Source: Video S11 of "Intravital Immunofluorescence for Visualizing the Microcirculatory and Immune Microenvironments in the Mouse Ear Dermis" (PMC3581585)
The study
The authors surgically expose the dorsal ear dermis of living, anaesthetised mice, stain it with antibodies and film cells and tissue structures with a wide-field fluorescence stereomicroscope (no optical sectioning).

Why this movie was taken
It is the stimulated condition, paired with a movie of unstimulated tissue. A wild-type mouse received blood from an EGFP mouse by tail vein; 25% of leukocytes were EGFP-labelled (green), and donor red cells can also carry EGFP. The dermis was treated with mouse serum activated by cobra venom factor, a source of anaphylatoxins. Lyve1 marks initial lymphatic vessels; collagen IV marks basement membranes of vessels and other structures. The caption gives Lyve1 as white and collagen IV as red, but the pattern in the frames suggests these may be swapped, so treat the assignment as unsure. Single panel, 56 frames, about 2 min apart on average; printed clock 19:09:57 to 21:08:33 (stated duration 115 min). Scale bar 50 µm.

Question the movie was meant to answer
How do the number, position and behaviour of the green cells compare over time in stimulated dermis, relative to the stained structures?

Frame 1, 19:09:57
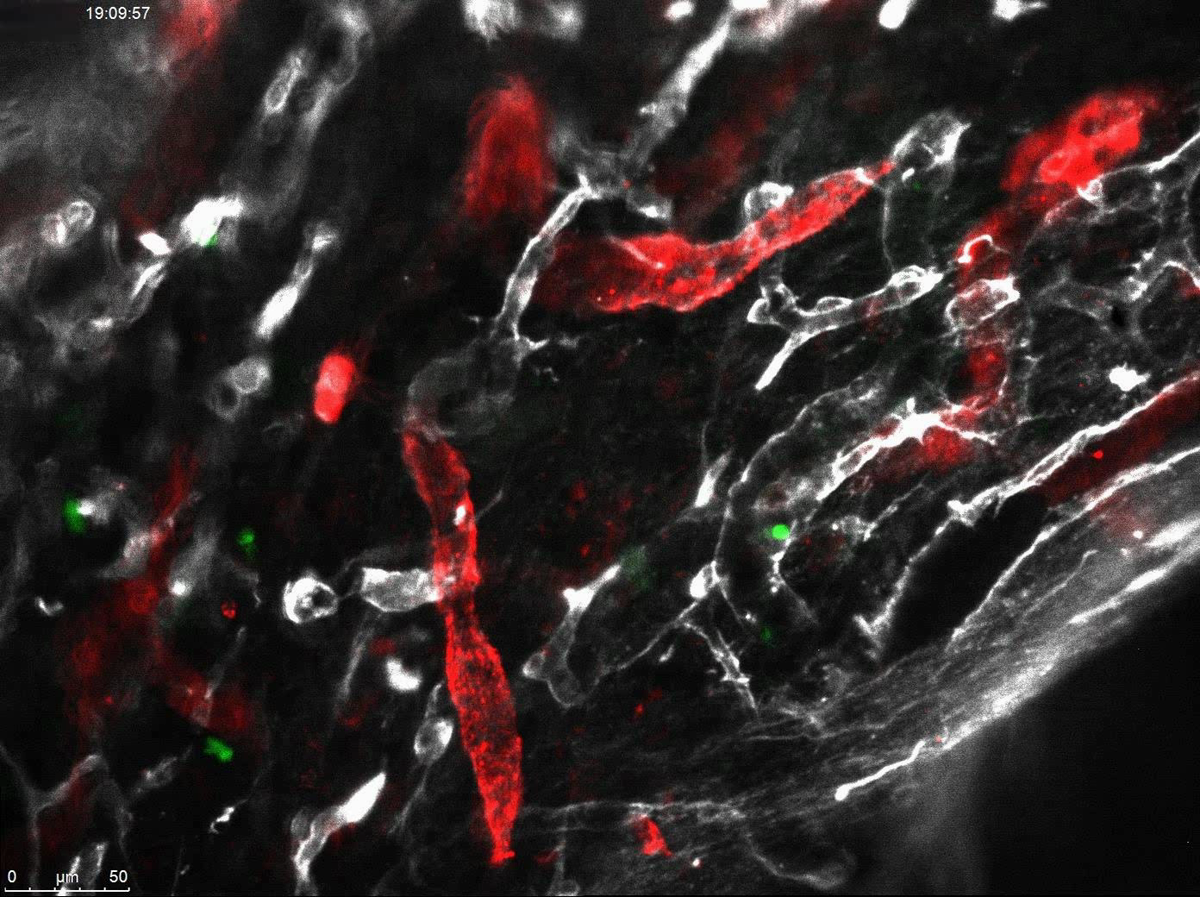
The exposed ear dermis holds two vessel systems. Blood vessels deliver leukocytes and are wrapped in continuous collagen IV basement membrane, while initial lymphatics are blunt, wide, leaky tubes with little basement membrane that drain fluid and cells. Judging by shape, I read the branching, hollow-walled tubes and rings as collagen IV around blood vessels (and perhaps fat cells or nerves), and the broad, tapering, granular-surfaced segments as Lyve1-positive lymphatics, although this reverses the caption. Some small, isolated Lyve1-like spots could be macrophages, which can also carry Lyve1.

The experiment asks how leukocytes respond to activated serum. From other work, C5a attracts neutrophils and monocytes and, with C3a, can activate mast cells and endothelium, so circulating cells adhere in venules, cross the wall and its basement membrane, then crawl through the matrix.

At this point the dermis contains few donor cells: roughly half a dozen distinct EGFP bodies, compact and scattered, several beside collagen IV-lined profiles and none clearly inside a lymphatic. There is no sign yet of mass recruitment. Without optical sectioning, overlap cannot separate cells inside vessels from those above or below, and EGFP alone does not distinguish leukocytes from trapped donor red cells. Only donor cells are visible, so host leukocytes may already be responding unseen.

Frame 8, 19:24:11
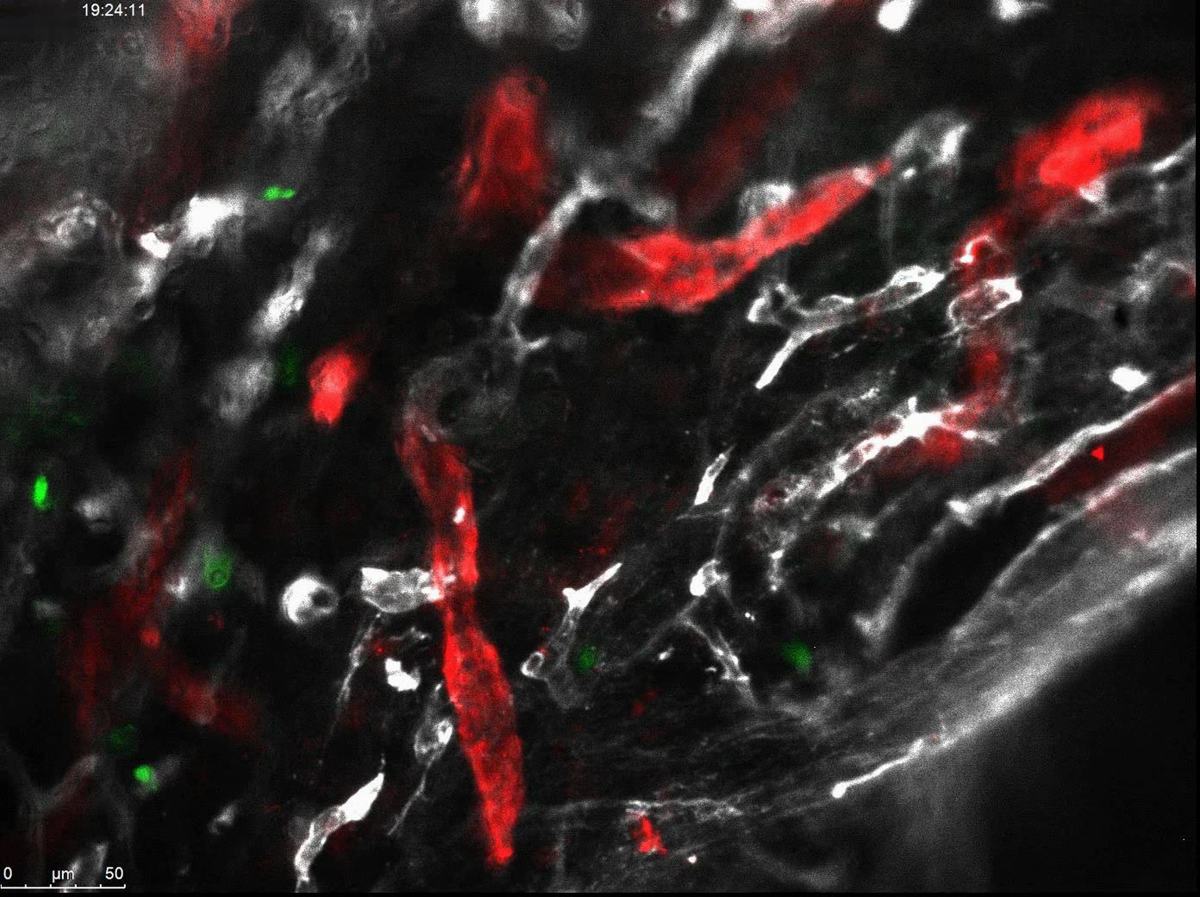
The donor cells are now crawling, which makes most of them leukocytes rather than trapped red cells. They elongate, round up and change direction between frames, covering up to roughly 10 µm per minute. That is amoeboid speed, far slower than blood flow, though crawling inside a vessel remains possible.

What appears to be one cell leaves a collagen IV-lined profile on the left, returns to it, then leaves on another side. Another stays nearly still before moving about 30 µm in the last six minutes, and a neighbour mostly lingers. A dim cell overlaps the isolated Lyve1-like body and then moves off beside it, so there is no evidence of lymphatic entry.

The central wide collagen IV-lined vessel holds two further cells. A dim one drifts slowly between its walls toward one end, consistent with crawling inside it or over it. A bright round one shifts about 8 µm per interval beside its wall and is gone by 19:18:05; it may have been carried off by blood or dropped out of the focal plane.

Paths share no direction, so this looks like random searching; bathing the dermis in activated serum probably gives no strong gradient. About nine bodies are visible, several blurred, but focus has shifted, so recruitment remains unproven.

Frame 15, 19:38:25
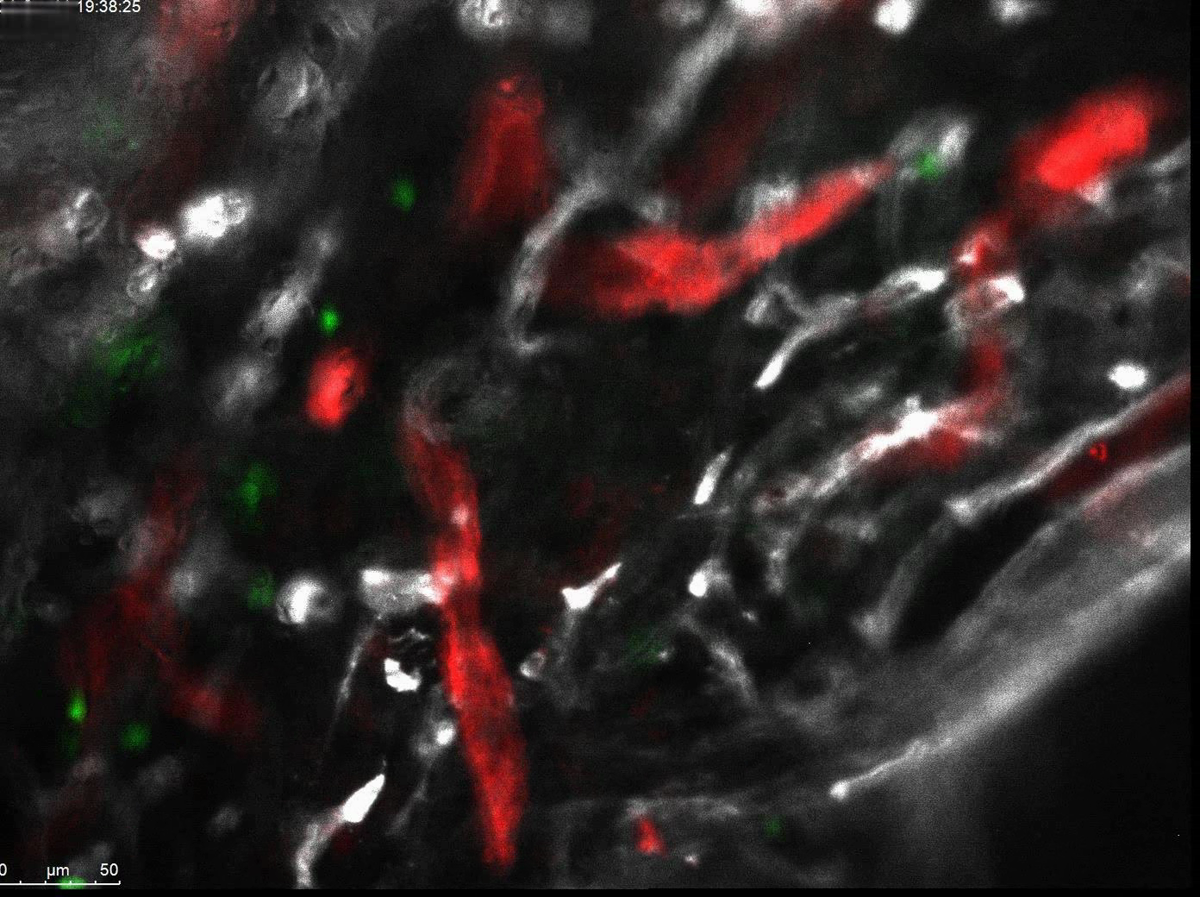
Nearly half an hour in, the donor leukocytes are still patrolling rather than massing. About a dozen bodies are visible against roughly ten before, but softer focus and cells crossing the field edge mean this does not show new extravasation.

Their behaviours differ. One cell at lower left reverses, then covers close to 90 µm in eight minutes in a fairly straight run and reaches the field edge, while its neighbour barely moves. Another appears beside the collagen IV-lined profile at the lymphatic's tapered tip, shifts about 15 µm onto it and stays there for the last four minutes. It may be adhering to the vessel or sampling local cues, though it could also lie above or below.

The cell near the isolated Lyve1-like body creeps past without visibly entering it. Alternating runs and pauses in unshared directions suggest activated, motile cells without a common chemoattractant gradient, probably neutrophils or monocytes. Whether the serum caused this needs the unstimulated movie.

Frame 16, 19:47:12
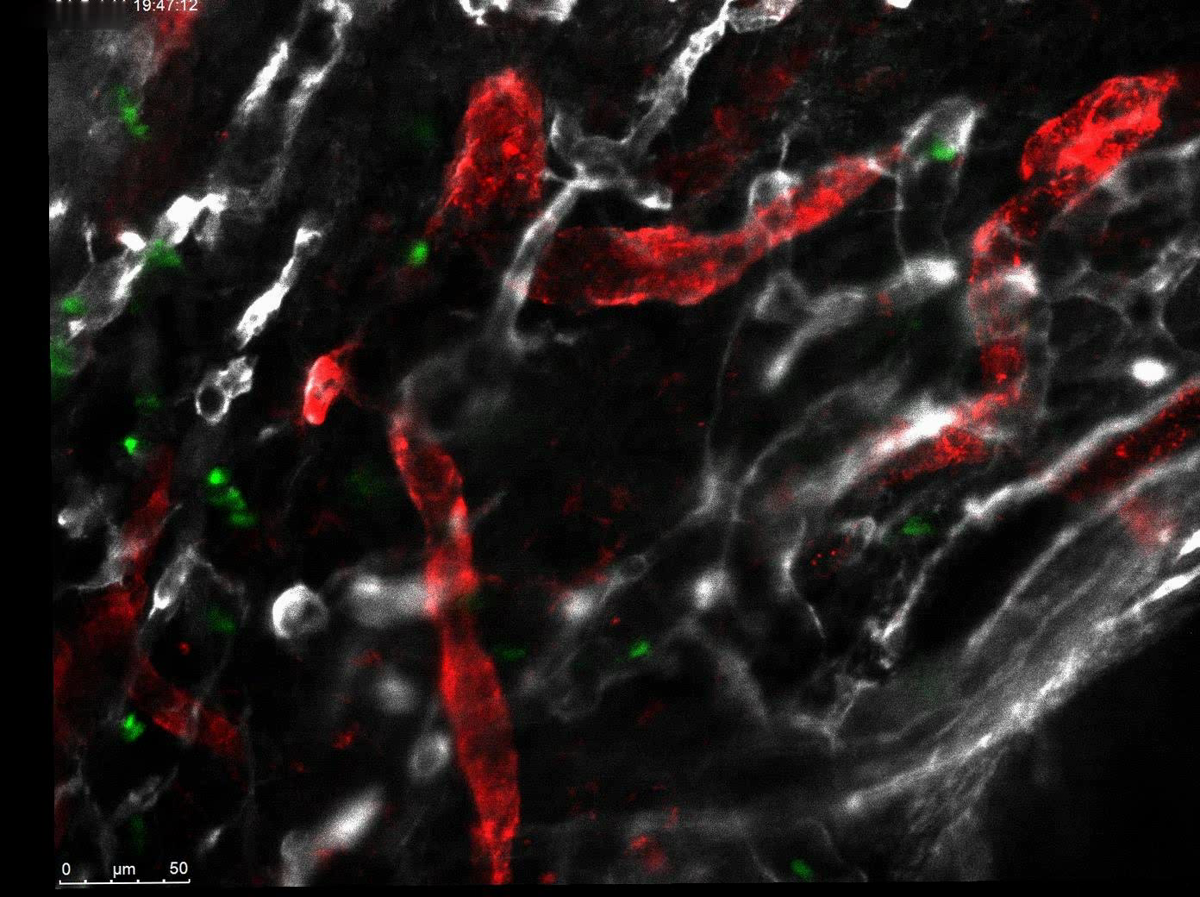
The donor leukocytes still search the dermis individually, but more are now visible around the collagen IV-lined vessels on the left. I count roughly 17 EGFP bodies, against about a dozen before. Nearly nine minutes went unrecorded and the view has been refocused, sharpest on the left where most cells appear. Modest recruitment from venules fits, but newly resolved cells could account for much of the step.

Several cells lie on or beside the upper-left vessel wall, where they could be adhering inside, crossing, or lying outside. Farther down, two or three bodies touch in a short file about 20 µm long, perhaps a brief encounter or one stretched cell. The cell at the lymphatic's tapered tip, if the same one, still overlaps a now-clear collagen IV-lined loop, suggesting prolonged adhesion or confinement; the break prevents certainty that it never left.

The isolated Lyve1-like body shows thin processes, consistent with a macrophage or part of a lymphatic; focus probably revealed them. The hollow-walled network strengthens the swapped-marker reading. No donor cell is clearly inside a lymphatic.

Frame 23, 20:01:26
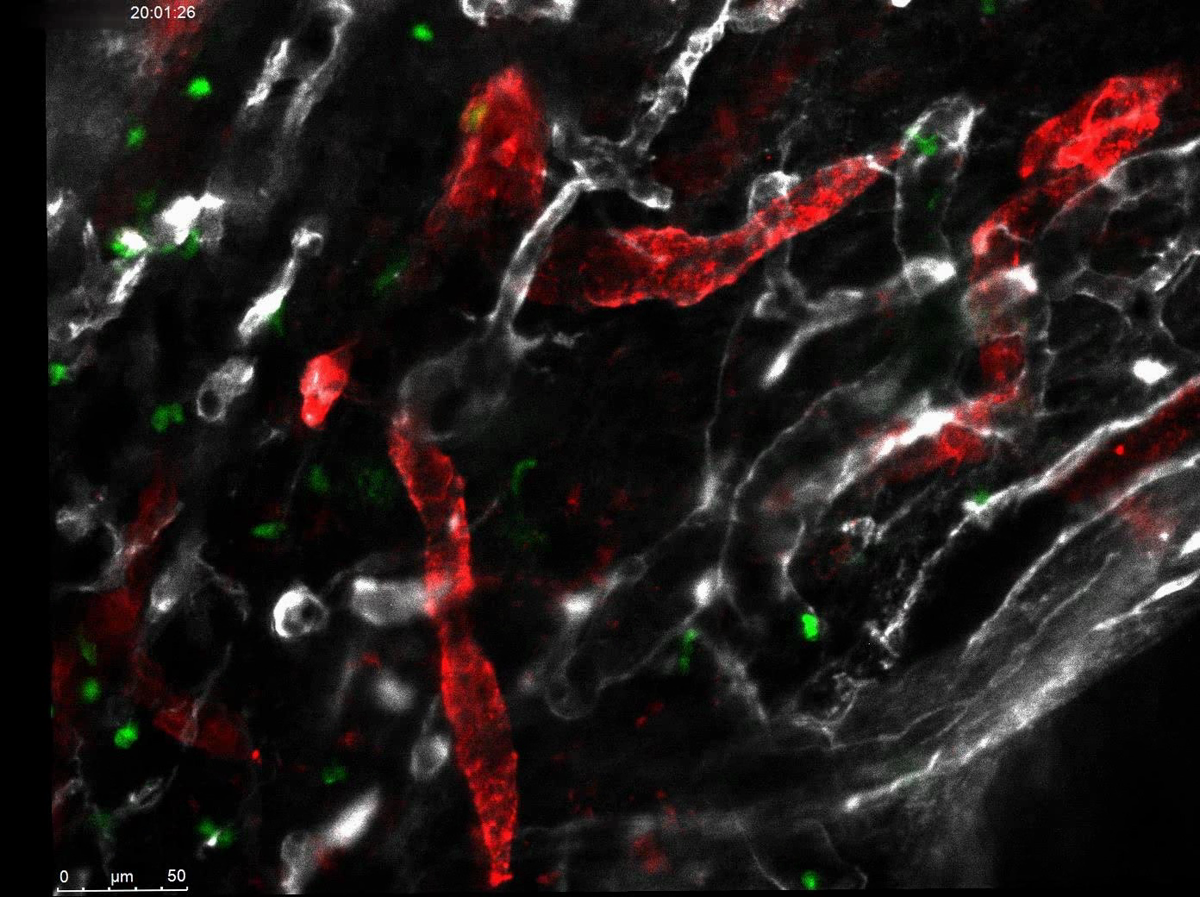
Recruitment of donor leukocytes is now more convincing: I count roughly 25 EGFP bodies against 17 to 20 before. Most of the rise is on the left, where vessel sharpness holds steady, so focus does not explain it there, although the centre and right have sharpened. Activated endothelium is probably passing cells into the dermis, but migration from outside the field would look the same, since no complete wall crossing is resolved.

A bright, large body appears at 19:59:24 against the end of a collagen IV-lined wall in the centre right, where nothing was visible two minutes earlier. It could have emerged from that vessel, crawled up from below the focal plane, or arrived in flow and stuck.

The other cells alternate between crawling and holding at vessels. One overlaps a small collagen IV-lined profile on the left, emerges beside it, then follows the neighbouring segment at about 6 µm per minute, suggesting movement along or out of a vessel. On the right, another travels nearly 30 µm to a collagen IV-lined wall and is still there several minutes later. The loop at the lymphatic's tip still contains EGFP, so adhesion or confinement persists.

A dim cell, after lingering, crawls onto the outline of the broad upper Lyve1-positive lymphatic. This is the clearest overlap so far, but one frame cannot separate entry from passage above or below.

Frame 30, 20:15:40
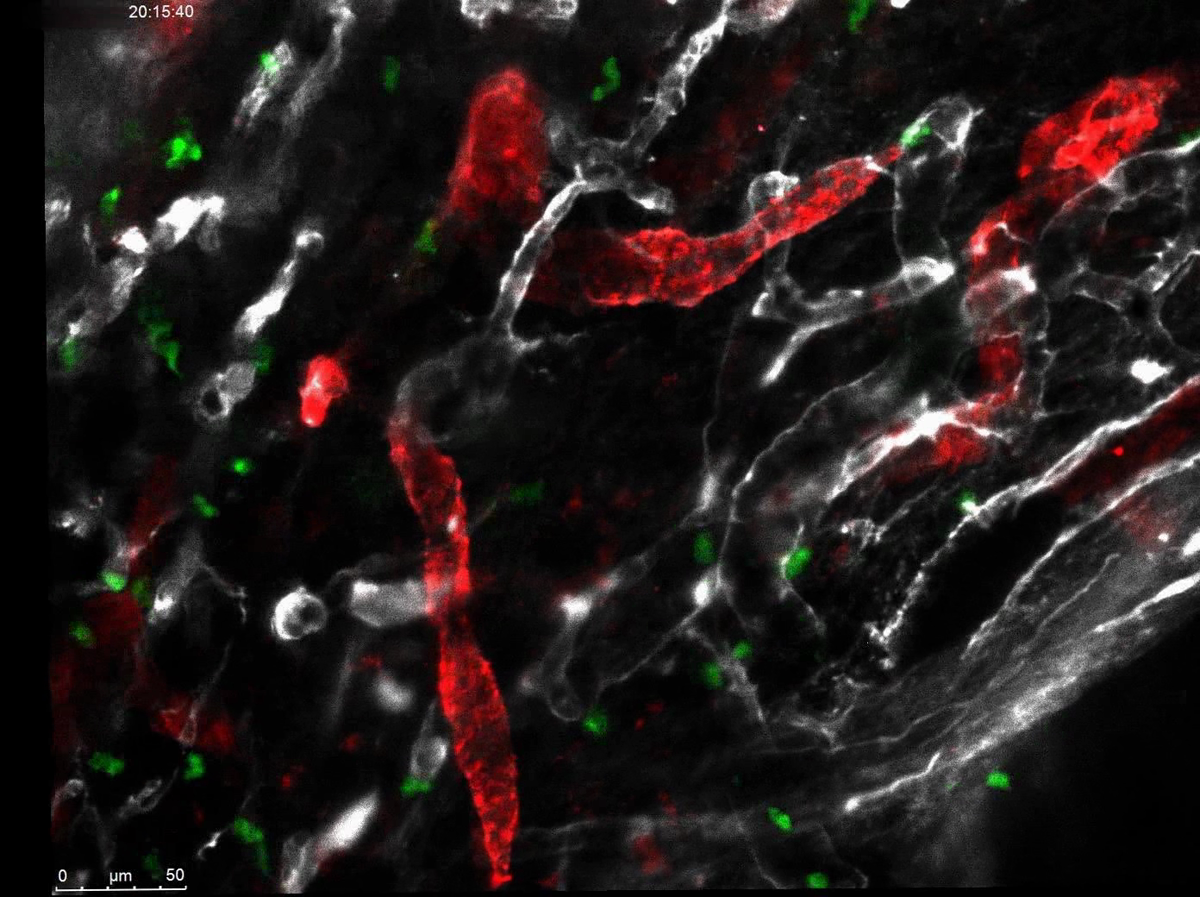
Donor leukocytes are now spreading into territory that was nearly empty. I count about 30 EGFP bodies, a small rise, but they have roughly doubled from five or six in the middle and right of the field, where slightly sharper focus may add a little. Several gather around the branching collagen IV-lined vessels there, which fits continued recruitment plus dispersal through the matrix. The bright body beside the central vessel stretches, splits into lobes and moves off, so it was probably one or two leukocytes pausing at the wall. No wall crossing is resolved, so venules and neighbouring dermis both remain possible sources.

The cell that overlapped the broad upper lymphatic crosses it and leaves on the far side within about four minutes, at about 6 µm per minute, so it probably passed over or under rather than entered. A second cell reaches that lymphatic's lower flank, backs off slightly and lingers beside it, perhaps sampling cues.

Some cells barely move. The one in the loop at the tapered lymphatic tip edges only about 6 µm onto the wall nearest the lymphatic and stretches along it, while another holds at a collagen IV-lined wall on the right, suggesting adhesion. Elsewhere paths still share no direction.

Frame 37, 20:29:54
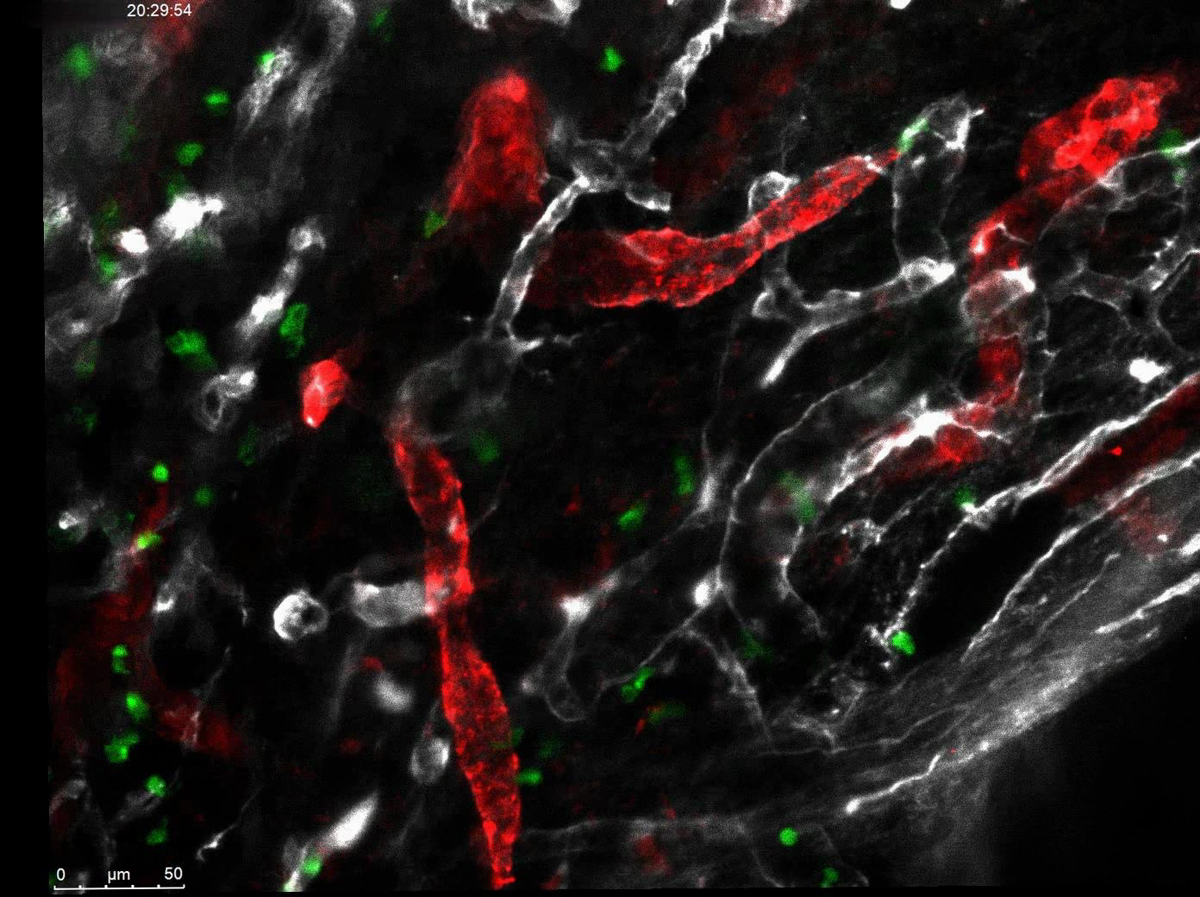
Donor leukocytes keep accumulating: I count roughly 38 EGFP bodies against about 30, though several are dim and part of the rise is not new arrival. A bright clump beside the upper-left vessel stretches and loosens into separate bodies over about ten minutes, so earlier counts probably scored touching cells as one. With vessel sharpness similar, continued entry from venules is likely, but still no wall crossing is resolved.

Slow contact-holding coexists with free crawling. On the left, one cell creeps only about 15-20 µm up the flank of a collagen IV-lined segment, changing shape as it goes, perhaps following the basement membrane. The cell beside the broad upper lymphatic stays at its edge throughout without entering, and EGFP in the loop at the tapered tip persists in elongated form.

At lower left, five bodies now form a loose column near a blurred Lyve1-positive segment. They may share a tissue path or local cue, but overlap cannot show lymphatic entry.

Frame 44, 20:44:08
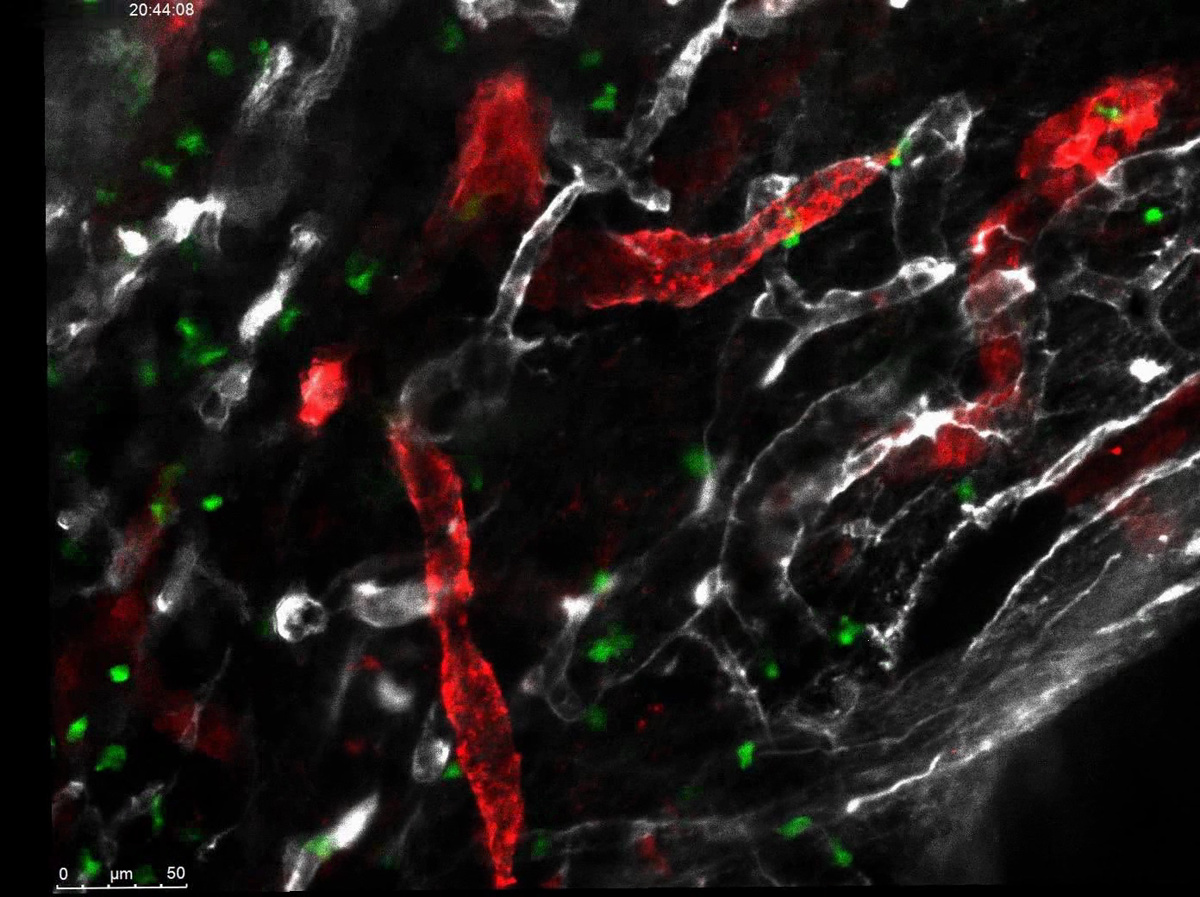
Donor leukocytes are now meeting lymphatics more often and staying longer, the best evidence so far for possible entry. Cells going in would probably be following cues such as chemokines from lymphatic endothelium. A cell that came from the neighbouring collagen IV-lined vessel has overlapped the upper-right Lyve1-positive lymphatic for about eight minutes, mostly pausing before a 10 µm step inward, unlike the earlier one that crossed in four. Another passes along a collagen IV-lined branch, slowing from about 9 to 5 µm per minute, and now straddles the tapered lymphatic's edge. The cell beside the broad upper lymphatic has edged onto its outline, and two on the blurred left segment linger there. All could still lie above or below.

The long-held cell in the loop has slid about 10 µm onto the lymphatic's narrow tip and stopped again. Movement along the wall favours slow adhesion over confinement in a closed space, and arrest at the tip makes this another entry candidate.

The lower-left column briefly clumps, then scatters, which argues against orderly traffic along a lymphatic. I count about 45 bodies against 38, so net accumulation continues at much the same pace as in the preceding intervals, mostly in the centre and on the left.

